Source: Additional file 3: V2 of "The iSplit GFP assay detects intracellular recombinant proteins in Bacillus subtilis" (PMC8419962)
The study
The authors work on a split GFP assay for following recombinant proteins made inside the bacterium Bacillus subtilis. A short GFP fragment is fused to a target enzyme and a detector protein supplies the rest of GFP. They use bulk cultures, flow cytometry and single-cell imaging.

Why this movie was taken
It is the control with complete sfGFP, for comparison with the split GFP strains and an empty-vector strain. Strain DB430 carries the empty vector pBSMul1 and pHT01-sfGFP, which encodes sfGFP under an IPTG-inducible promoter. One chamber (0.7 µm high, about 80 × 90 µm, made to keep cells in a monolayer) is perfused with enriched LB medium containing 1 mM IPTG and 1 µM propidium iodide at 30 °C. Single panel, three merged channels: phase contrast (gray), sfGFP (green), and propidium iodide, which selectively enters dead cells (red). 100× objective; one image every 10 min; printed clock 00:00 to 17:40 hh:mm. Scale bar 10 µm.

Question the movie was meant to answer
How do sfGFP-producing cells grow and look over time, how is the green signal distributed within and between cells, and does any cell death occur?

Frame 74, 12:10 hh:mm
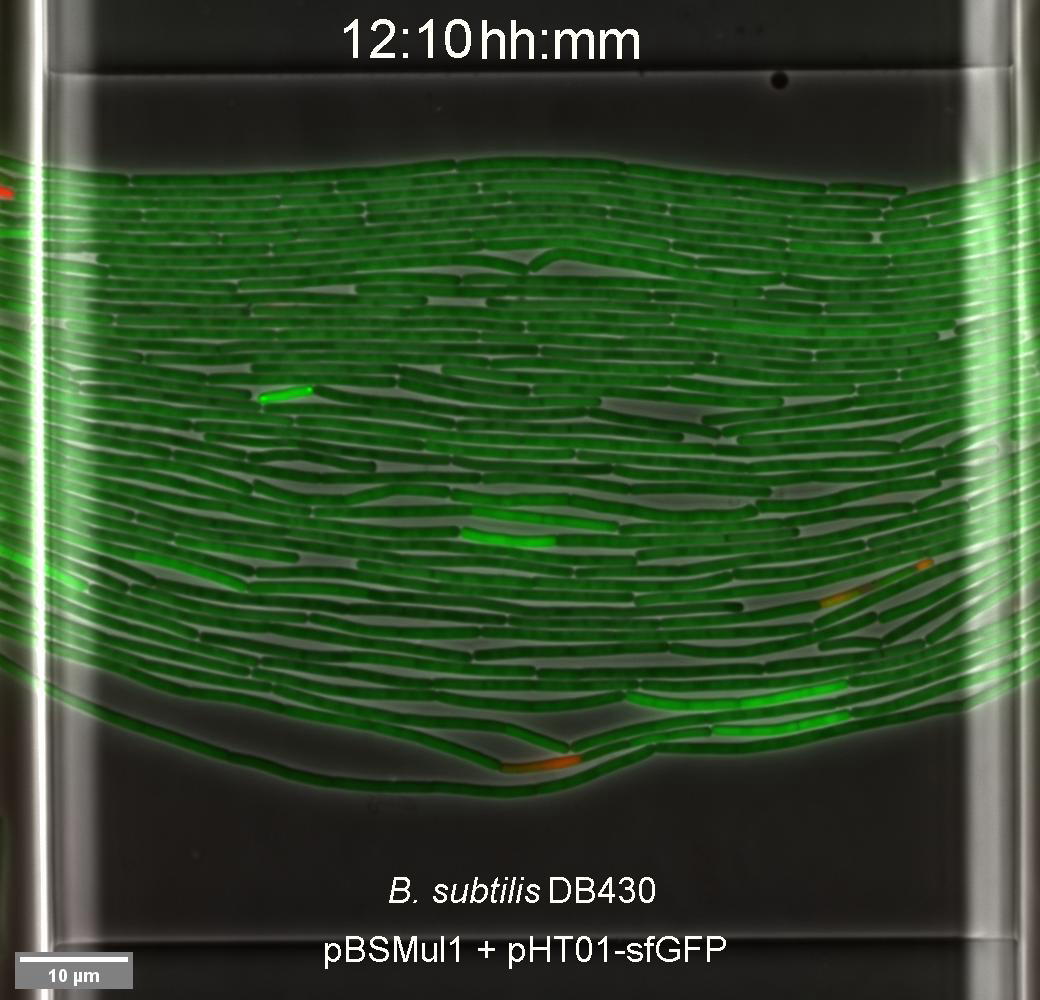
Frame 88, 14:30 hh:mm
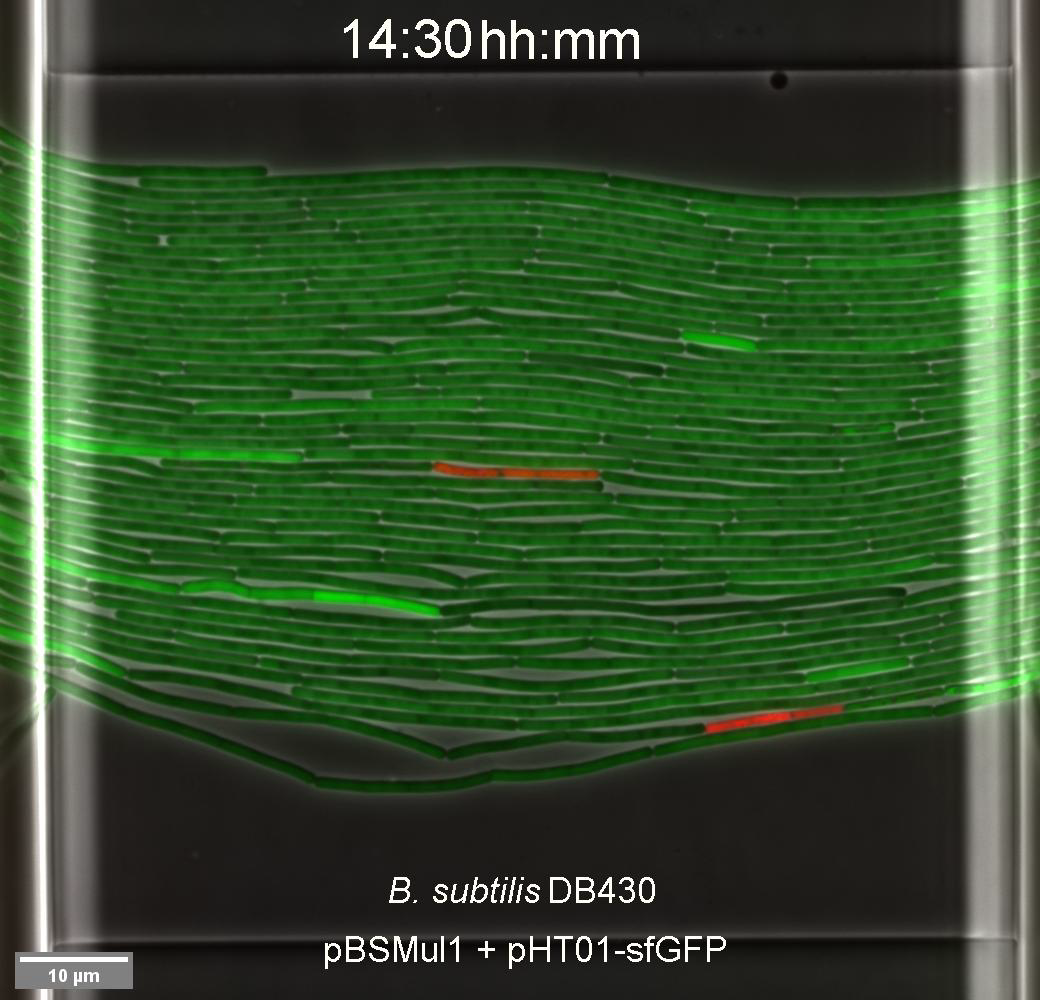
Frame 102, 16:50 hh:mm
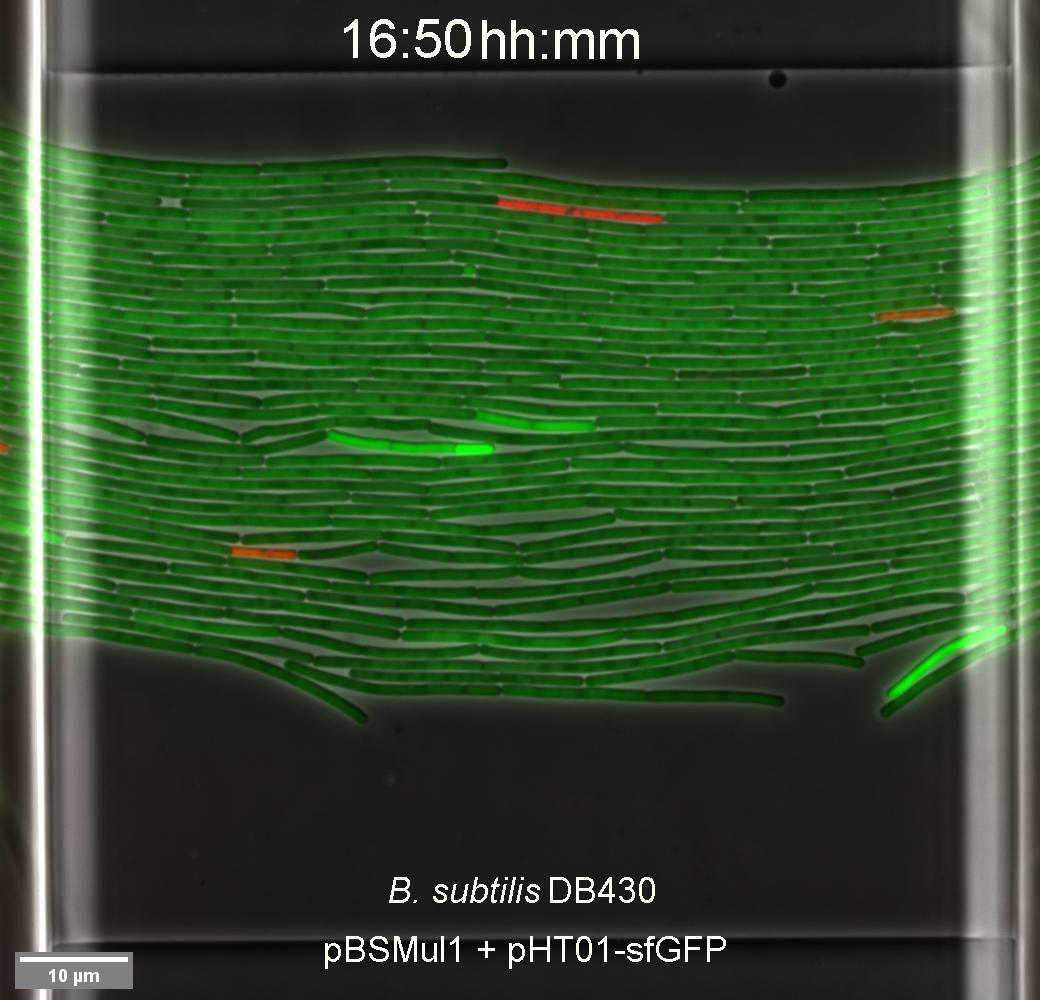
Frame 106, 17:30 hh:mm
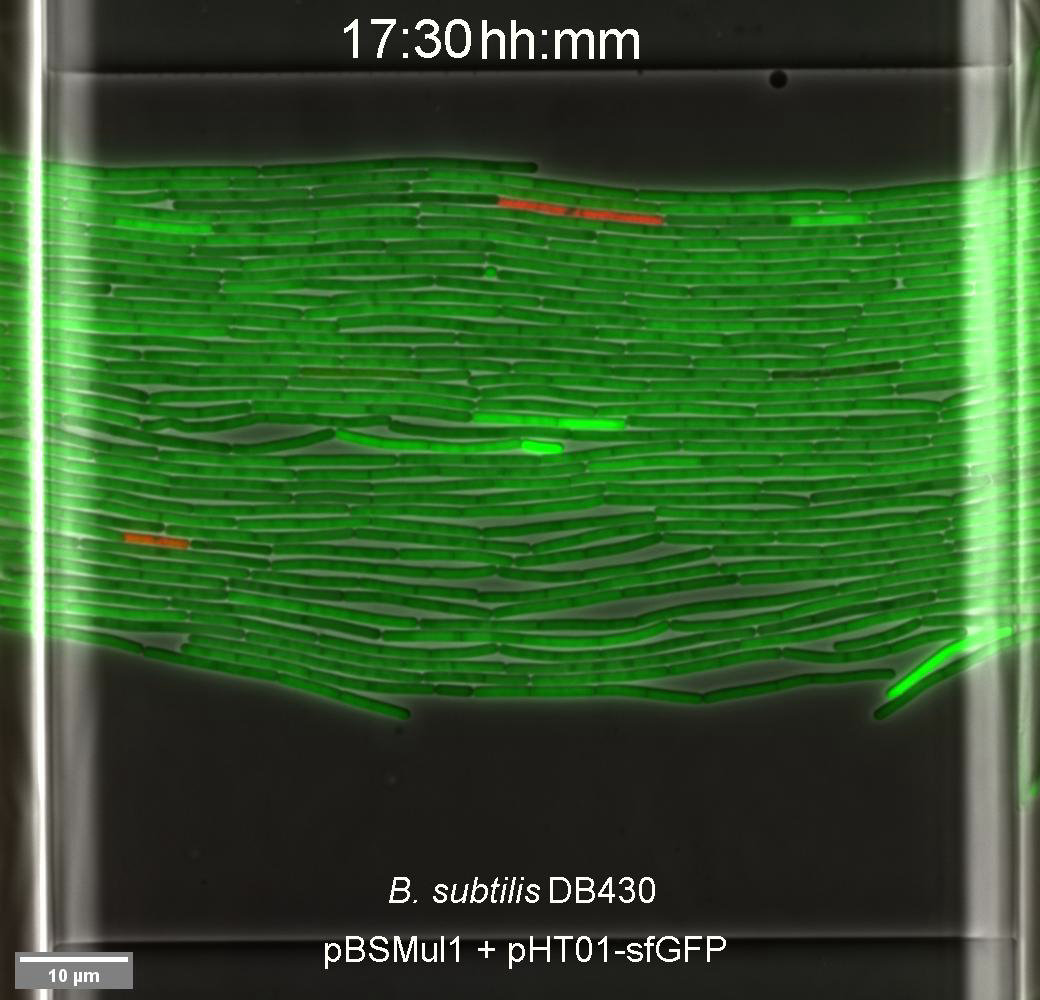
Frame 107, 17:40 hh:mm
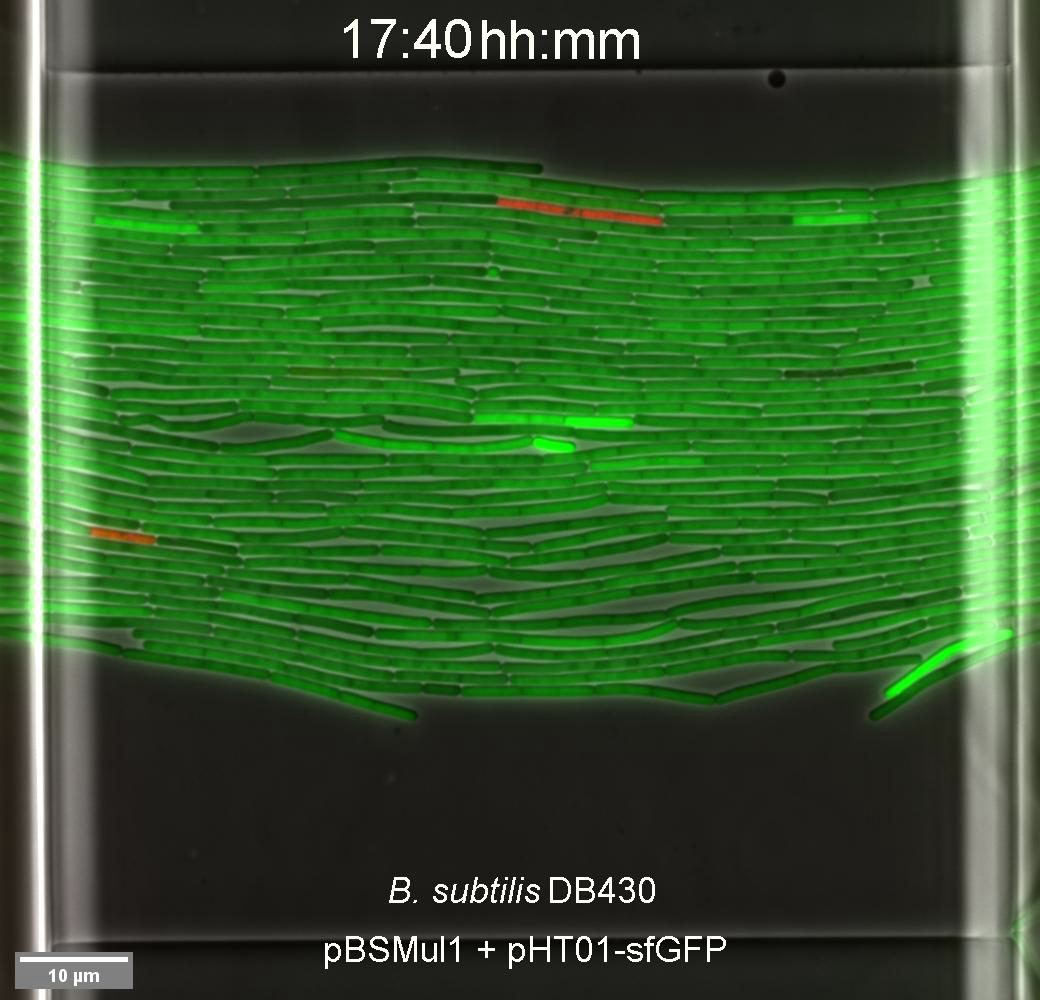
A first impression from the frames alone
Living cells brighten together late, by more than the growth slowdown predicts. Frames: most living cells brighten in step by about 60% from 16:20 to 17:40, while dye-stained rods gain only the surrounding glow, so a lamp change is unlikely. Inference: if sfGFP was near steady state and doubling time lengthened from about 78 to 100 min, weaker dilution alone would give roughly a 10-15% rise in 80 min. The rest would need synthesis per volume to rise nearly twofold. Perfusion is nominally constant and the earlier variation was cell by cell, so a synchronous rise suggests a shared cue: crowding, nutrient or oxygen limitation, a medium disturbance, or a transition-phase change in promoter or plasmid activity.

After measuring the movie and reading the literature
Bacteria all brighten together near movie's end
In the last 70 to 80 minutes nearly all tracked living bacteria in one chamber become about one and a half times greener while growing only slightly more slowly, so slower dilution is not enough; what triggered it is untested.

The limits come first. This is one chamber in merged 8-bit colour, with no second sfGFP chamber and no pump, oxygen or exposure record. The cause is untested.

What is seen is solid. The sfGFP sheet keeps nearly constant brightness for hours, then climbs smoothly from about frame 100 (16:30) to the end: in-cell green 62 to 97, x1.56, between frames 99 and 107. With tracks checked forward and back, 366 of 392 rise by at least 10% between frames 101 and 107, median x1.45, while 26 do not. The same measure finds no rise in the two preceding windows (x0.95 and x0.96). All x- and y-bins take part.

A gain change is unlikely but not closed. Of three dark references, two rise only x1.2 while their surroundings gain about x1.5; the third scales fully with its neighbours, as blur or gain would make it. Background and phase image are steady.

The key test is growth. Within-row stretching gives 0.53-0.61/h before and 0.46-0.49/h during most of the rise, 0.36/h at the last step. Tracked pairs give 0.557, 0.541 and 0.432/h for frames 95-99, 99-103 and 103-107. Green has already gained x1.22 in 99-103, when growth is hardly changed. Constant synthesis predicts x1.03-1.05; the observed rise requires 1.6-2.3 fold more synthesis or maturation per volume. Only complete growth arrest, x1.46-1.49, would do instead, and both methods contradict it. So the first reader's "more than the slowdown predicts" holds in this chamber.

Why is weaker. At nearly the same clock time the empty-vector sheet slows to a third and the arrested 8-nt split-GFP chamber restarts, both with best breakpoint 102. But when every frame is ranked, this step is first of 36 in V1, with an almost equal one at frame 76, only seventh of 51 in V4 and eleventh of 51 in V2's own stretching. V3 shows nothing, V1 and V4 go opposite ways, and the paper does not say that the movies are one run. I therefore hold a shared environmental disturbance at about 50%, with local, oxygen-maturation and cell-intrinsic causes open. Fast brightening repeats in 0 of 3 other movies, none with intact sfGFP.

The paper does not report the rise; Fig. 6B at about 18 h shows the bright state as representative, and Fig. S1 is bulk endpoint data. More GFP at slower growth, beyond dilution, is known in B. subtilis (PMC5683663). What remains is an unplanned fast case of it, of modest interest.

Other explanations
1. A cue local to this chamber (crowding, local nutrient or oxygen use), 15%. For: no other chamber brightens. Against: the sheet had been crowded for hours without it, and no graded onset was seen across x or y. Untested.
2. Oxygen rise maturing dark sfGFP, 12%. For: a rapid rise of this sort was seen with E. coli in comparable chips (PMC10318409). Against: growth falls rather than rises. Untested.
3. Cell-intrinsic transition-phase change in promoter or plasmid, 10%. For: batch P_hyspank-sfGFP level changes with growth phase (PMC6117926). Against: synchrony across bins under outflow. Untested.
4. Growth slowdown alone, 6%. For: growth does fall, and complete arrest from frame 101 would give x1.46-1.49, inside the observed range. Against: two methods show growth continuing at 0.42-0.49/h in most of the window, and predicted gain is x1.03-1.05.
5. Lamp, exposure or display change, 6%. For: similar fold in all bins, and 1 of 3 dark references scales with neighbours. Against: 2 of 3 do not; ramp is smooth; 26 of 392 tracks do not rise; V3 green is flat, 21.2 to 20.8, valid only if it is the same run.

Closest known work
PMC5683663 (opened at passages), nearest: B. subtilis gfp fusions give more protein at slower growth, through dilution and translation efficiency about equally (each fourfold, 0.4-1.7/h). Same: more GFP at slower growth than dilution predicts. Differs: balanced growth in different conditions. Left as new: only an unplanned, fast, chamber-wide rise that is already under way before growth has clearly slowed.
PMC10318409 (opened at passages): E. coli GFP rises 7-fold after a deliberate switch to 21% oxygen, 400 nL/min. Same: fast population-wide rise. Differs: species, imposed switch.
PMC6117926 (opened at passages): IPTG-driven sfGFP in B. subtilis batch culture, level and heterogeneity change around stationary phase. Differs: batch, no synchronous step.
PMC5289222 (not opened, abstract): slower growth raises Spo0A activity. PMC9719910 (not opened, abstract): E. coli slows immediately in spent medium. Both differ in readout.

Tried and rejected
RANSAC plane fit of growth: few inliers because rows slide; replaced by within-row slopes and checked by tracked pairs. Bright dot as fixed reference: swamped by neighbours. Late disappearance of dark spots inside cells: not supported, along-cell CV 0.036-0.041 throughout. Outer-channel filling as flow-stop readout: clear only in V4 at frame 107. Edge-first wave from the channels: not seen at 10-min resolution. Shared jitter as proof of one run: inconclusive. Frame-102 coincidence as proof of a shared cue: weakened by step ranks 1/36 (V1), 7/51 (V4), 11/51 (V2).

